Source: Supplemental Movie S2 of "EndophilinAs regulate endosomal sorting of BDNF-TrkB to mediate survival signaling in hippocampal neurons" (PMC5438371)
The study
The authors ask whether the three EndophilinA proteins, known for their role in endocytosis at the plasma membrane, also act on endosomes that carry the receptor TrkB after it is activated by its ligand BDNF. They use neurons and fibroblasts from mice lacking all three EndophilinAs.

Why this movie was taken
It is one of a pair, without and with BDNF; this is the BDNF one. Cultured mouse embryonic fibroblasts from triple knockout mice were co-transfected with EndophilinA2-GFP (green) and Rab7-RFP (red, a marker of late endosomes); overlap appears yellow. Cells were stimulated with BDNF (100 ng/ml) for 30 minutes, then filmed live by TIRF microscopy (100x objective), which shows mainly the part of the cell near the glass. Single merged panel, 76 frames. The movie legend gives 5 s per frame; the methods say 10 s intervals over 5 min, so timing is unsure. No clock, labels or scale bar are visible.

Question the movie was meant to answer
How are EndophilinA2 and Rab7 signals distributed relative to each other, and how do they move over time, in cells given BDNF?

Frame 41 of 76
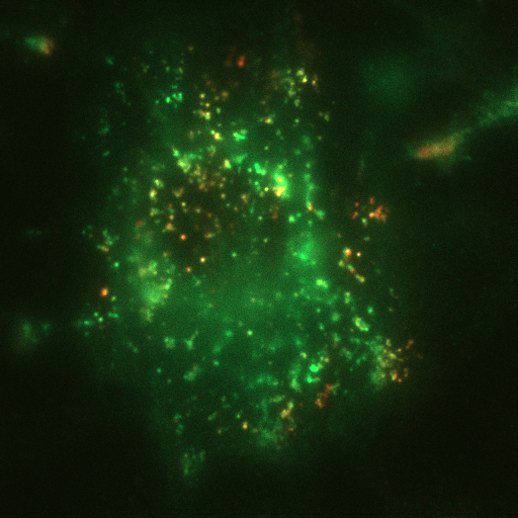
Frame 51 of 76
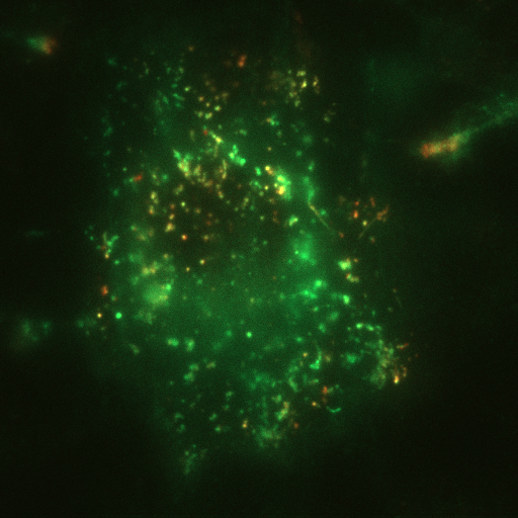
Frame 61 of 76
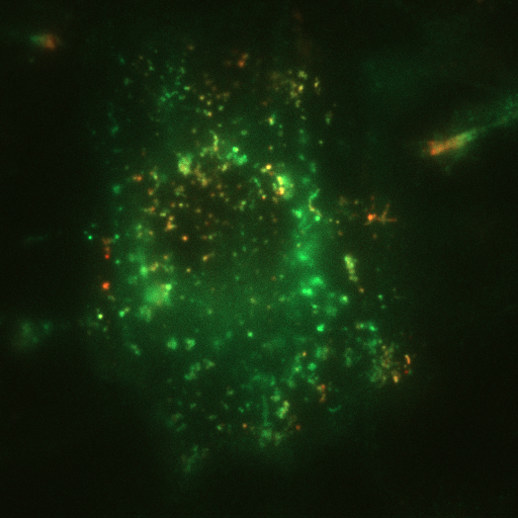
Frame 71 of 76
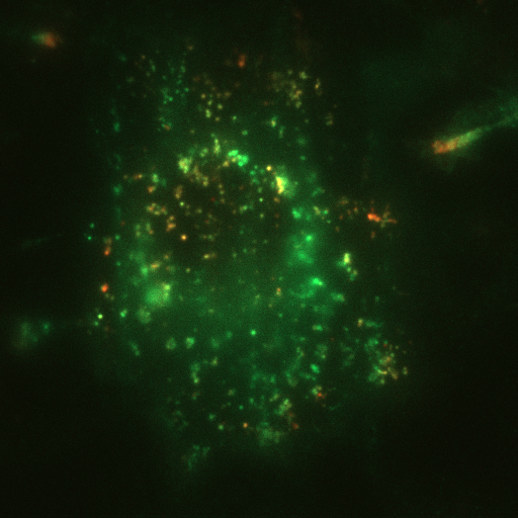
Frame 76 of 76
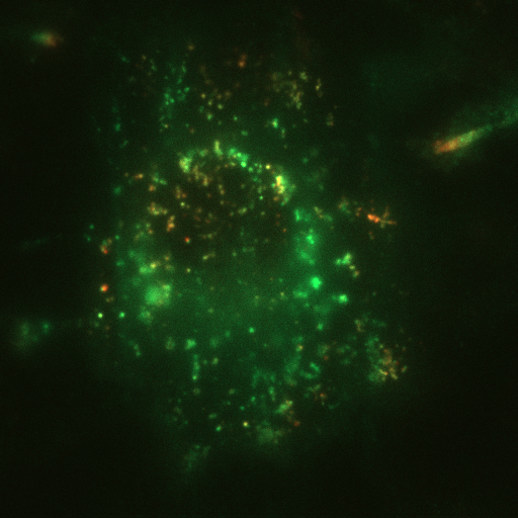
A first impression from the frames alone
A curved EndophilinA2 tubule emerges beside a Rab7 string and persists nearly free of Rab7. Seen: a curved EndophilinA2 tubule appears at the end of the Rab7-rich string. Its base is mixed at first, then the string shrinks, a gap opens, and the tubule stays for many intervals with little Rab7 before fading. Inference: EndophilinA2 may coat a recycling-type tubule sorted away from the Rab7 domain of a late endosome. A plasma-membrane invagination lying next to the string would look similar. If it is endosomal, this would be an EndophilinA2 step in sorting, not merely presence on late endosomes.

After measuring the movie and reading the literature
Endophilin tubule parts from a Rab7-rich string
In one event in one cell, a thin tube coated with the membrane-bending protein EndophilinA2 appeared at the end of a Rab7-marked string, lost the Rab7 signal at its base, became separated by a visible gap, and stayed nearly in place for minutes while fading.

This rests on one event in one cell. None of five other movies showed a second among the top detector hits viewed, and the tests that would prove endosomal origin, fission or sorting (surface dye, cargo, membrane label) cannot be run on this material.

What is seen is clear. A thin green EndophilinA2 tubule appears in frame 42 at the end of a Rab7-rich string near the lower right margin of the cell, and reaches its main length by frames 46-52. Drift and colour offset are below one pixel.

The colour history is the informative part. In frames 42-48 a fine red line lies on the base of the tubule. Base red falls from 37 units in frame 45 to 5 in frame 52, while green there falls only from 45 to 34, then drops to 14 in frame 53. Bleed-through would make both fall together. The outer tubule is bright in EndophilinA2 and low in Rab7 from the start, though not provably free of it. Red and green touch in the frames sampled up to 50; a gap flickers between 2 and 6 pixels in frames 51-54 and is 7-9 pixels in those sampled from 56. The string edge retreats only 2-3 pixels, so much of the gap is signal lost at the base. The tubule stays nearly still and loses two thirds of its signal between frames 55 and 65, more than bleaching explains.

My reading, at about 50%, is that this tubule was joined to the Rab7 endosome and parted from it. A plasma-membrane invagination beside the string is a serious rival (about 30%): the tubule is near the margin and still, and EndophilinA2 acts on surface tubules in MEFs. Chance contact has a 14% rate in that corner. Rab7 may simply have dissociated or left the shallow TIRF field. BDNF dependence is untested.

The paper already reports EndophilinA2 tubules on Rab7 endosomes with BDNF, shows one for 200 s, and discusses scission and retromer. Its tubules are double-labelled. What is left as new is a mostly Rab7-free tubule body that separates after Rab7 leaves the base, with the caveat that one panel of Fig. 5C was seen only at low magnification. Endophilin-scaffolded tubes are known to break under pull. This is a new detail of a known kind of event. A surface dye or quencher, with labelled BDNF or TrkB and a retromer marker, would decide it.

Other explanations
(1) Plasma-membrane invagination lying beside the string, about 30%. For: sharp in TIRF, near the cell margin, nearly immobile, and EndophilinA2 is recruited to tubular plasma-membrane invaginations in MEFs (PMC7725609). Against: red on the base in frames 42-48; canonical FEME carriers are about 1 micrometre and rapidly transported (PMC7319585), although overexpressed EndophilinA2 could hold one open.
(2) Rab7 dissociating, or Rab7 membrane leaving the TIRF field, with the tubule still joined out of view, about 13%. For: the string changes shape throughout and the red edge hardly moves. It cannot be separated from fission here.
(3) EndophilinA2 loading onto a pre-existing unlabelled tubule (early or recycling endosome, ER) touching the string, about 5%. Extension of green in frames 42-46 fits coat spread as well as membrane growth.
(4) Artefact (bleed-through, drift, compression), about 2%: checks speak against it.

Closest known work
Nearest: PMC5438371 (opened, the source). Same proteins, cells and BDNF; EndophilinA2 tubules on Rab7 endosomes, double-labelled. Left as new: in one event, a mostly Rab7-free tubule body, Rab7 lost from the base first, then a gap.
PMC7725609 (opened, passages): MEFs; EndophilinA2 needed for fission of endocytic tubules and recruited to plasma-membrane invaginations; surface-derived, no Rab7 string.
PMC5576516 (opened, passages): EndophilinA2-scaffolded tubes are cut when pulled; mostly reconstitution, not late endosomes.
PMC7319585 (opened, passages): review of fast endophilin-mediated endocytosis, the main rival.
PMC8353527 (opened, searched for endophilin, no match): scission of recycling tubules by other proteins.
PMC8504969 (abstract only): yeast SNX-BAR endosomal recycling tubules and scission.
PMC5412567 (abstract only): endosomal tubule fission at ER contacts.

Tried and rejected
Bleed-through (base red falls several-fold before green). Drift or channel offset. Bleaching as sole cause of fading. Pulling by a retreating string: dropped as a supporting argument, because the red edge moves only 2-3 px. First ridge detector: too permissive, not used. The stricter detector recovers the known tubule first, but most other viewed hits are edges, haze or rows of puncta, so its counts (28 main; 23, 20, 17, 0, 2 in S1, S3, S4, S5, S6) are not tubule rates; I note that S1 without BDNF gives a similar raw count to the main movie, which offers no support for a BDNF effect. Chance contact: 14%, so contact in one frame is not proof.

